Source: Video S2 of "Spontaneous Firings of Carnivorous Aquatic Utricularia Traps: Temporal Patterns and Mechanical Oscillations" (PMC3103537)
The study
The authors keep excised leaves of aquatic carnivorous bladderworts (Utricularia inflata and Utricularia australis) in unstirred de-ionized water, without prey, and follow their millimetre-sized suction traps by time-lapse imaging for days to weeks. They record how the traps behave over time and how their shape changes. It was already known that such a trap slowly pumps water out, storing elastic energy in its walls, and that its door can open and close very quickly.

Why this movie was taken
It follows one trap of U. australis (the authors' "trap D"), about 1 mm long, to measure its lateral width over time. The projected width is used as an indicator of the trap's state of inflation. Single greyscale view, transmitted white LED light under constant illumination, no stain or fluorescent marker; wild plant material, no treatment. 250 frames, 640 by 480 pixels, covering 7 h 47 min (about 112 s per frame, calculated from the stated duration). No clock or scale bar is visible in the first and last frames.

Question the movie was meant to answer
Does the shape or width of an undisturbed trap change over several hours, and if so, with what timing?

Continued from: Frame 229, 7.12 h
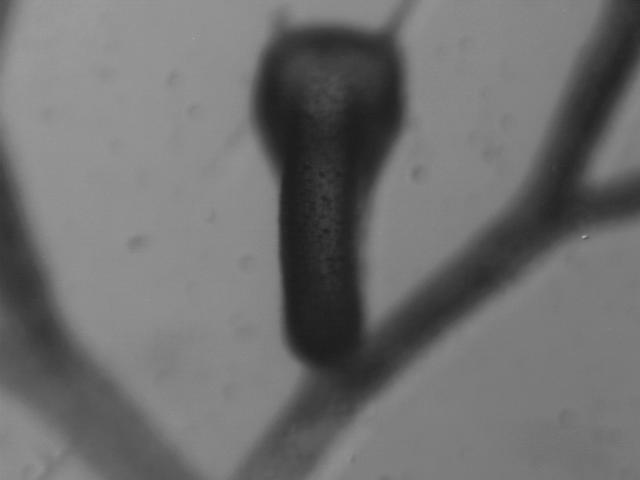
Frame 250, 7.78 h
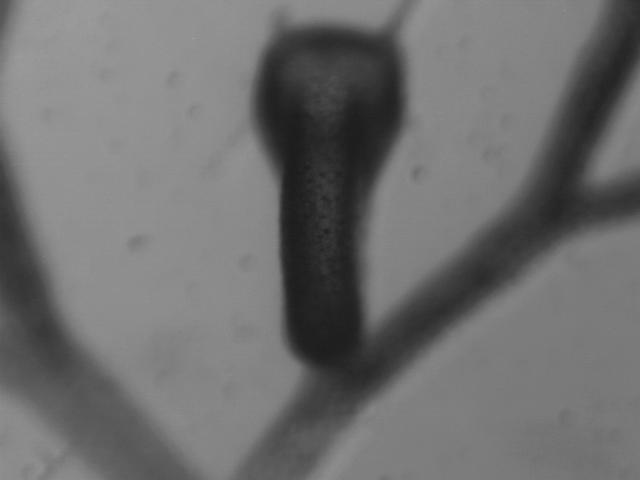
The trap stays set to the end of the movie, so it has now held its suction for about 1.7 hours since the eighth firing. Its flank stays hollowed and its body narrows by only about 1%, with no partly refilled shape, again consistent with a near balance of pumping and leakage in elastic walls. Specks drift past, one of them over the edge of the mouth region, without any recoil.

Over nearly eight hours, this trap changed width repeatedly without visible prey: eight sudden refills, each followed by about 20 minutes of slow narrowing, came in two bursts of four separated by a 3.7-hour hold. The last hold is cut off by the end of recording, so its full length is unknown.

The repeatable reloads suggest that pumping sets the shortest gap between firings. What makes the door fire then or wait is not settled; small changes in its stability, tiny disturbances and unseen touches on the trigger hairs all remain possible.

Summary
This bladderwort trap works as a pump-loaded spring. From other work, wall glands move water out behind a watertight door, so the flexible side walls bend inward and store elastic energy; when the door opens, the walls recoil and water enters.

The trap began narrow and probably set. It then widened suddenly eight times, at about 0.3, 0.66, 1.03, 1.37, 5.09, 5.44, 5.78 and 6.12 h. Each time the body widened by roughly 35–40% within one frame interval and the stiffer mouth region by only 5–7%. The door's movement is inferred, being too fast to see.

After each refill the body narrowed over about 20 minutes, fastest at first, probably because rising suction opposes pumping and drives back-leakage. Firings came in two bursts of four, about 20 minutes apart. Between the bursts the trap stayed set for most of 3.7 hours, narrowing only by a few percent at most, and it stayed set again after the last reload until recording ended at 7.78 h.

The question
Yes: without visible prey, the trap's width changes repeatedly. The movie answers this clearly for width in this one trap. The set shape at 0.00 h and the refilled shape at 1.03 h show the two extremes; 5.75 h shows a reloaded trap just before firing; 4.37 and 7.78 h show holds.

The timing is mixed: six of seven gaps between firings are close to 20 minutes, and one is about 3.7 hours. Two bursts are too few to establish a longer rhythm. The cause is only partly addressed: near-regular gaps favour an internal origin, but the door and trigger hairs are not resolved, so unseen touches remain possible.

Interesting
1. The trap fired in two bursts of four. Other work describes "bursting" traps beside regular and random ones (PMC4717191), but not what sets the burst. A firing may leave the door temporarily easier to buckle, or a visitor may linger: specks lay at or over the mouth region within a few minutes of the fifth, sixth and seventh firings, yet similar specks at other times were followed by no firing. The pattern is clear, its meaning uncertain. Recording many traps for days in filtered water, with high-speed views of the door, would test both.

2. The trap fired while still narrowing within bursts, yet held for hours at an equal or slightly narrower width (5.75 against 4.37 h). The first and fifth firings followed holds, at the narrowest body widths seen before any firing. The door's buckling point may therefore vary. I am moderately confident, since width only approximates suction and these differences are a few percent; measuring internal pressure alongside door shape, and adding controlled small disturbances, would test it.

3. The same flank hollowed at each reload, although both flanks moved inward by similar amounts. That makes a tilted trap, or a difference in wall shape, more likely than one much softer wall. The repetition is clear, the cause a guess. Imaging from several angles, then sectioning both walls or measuring their stiffness, would distinguish these.

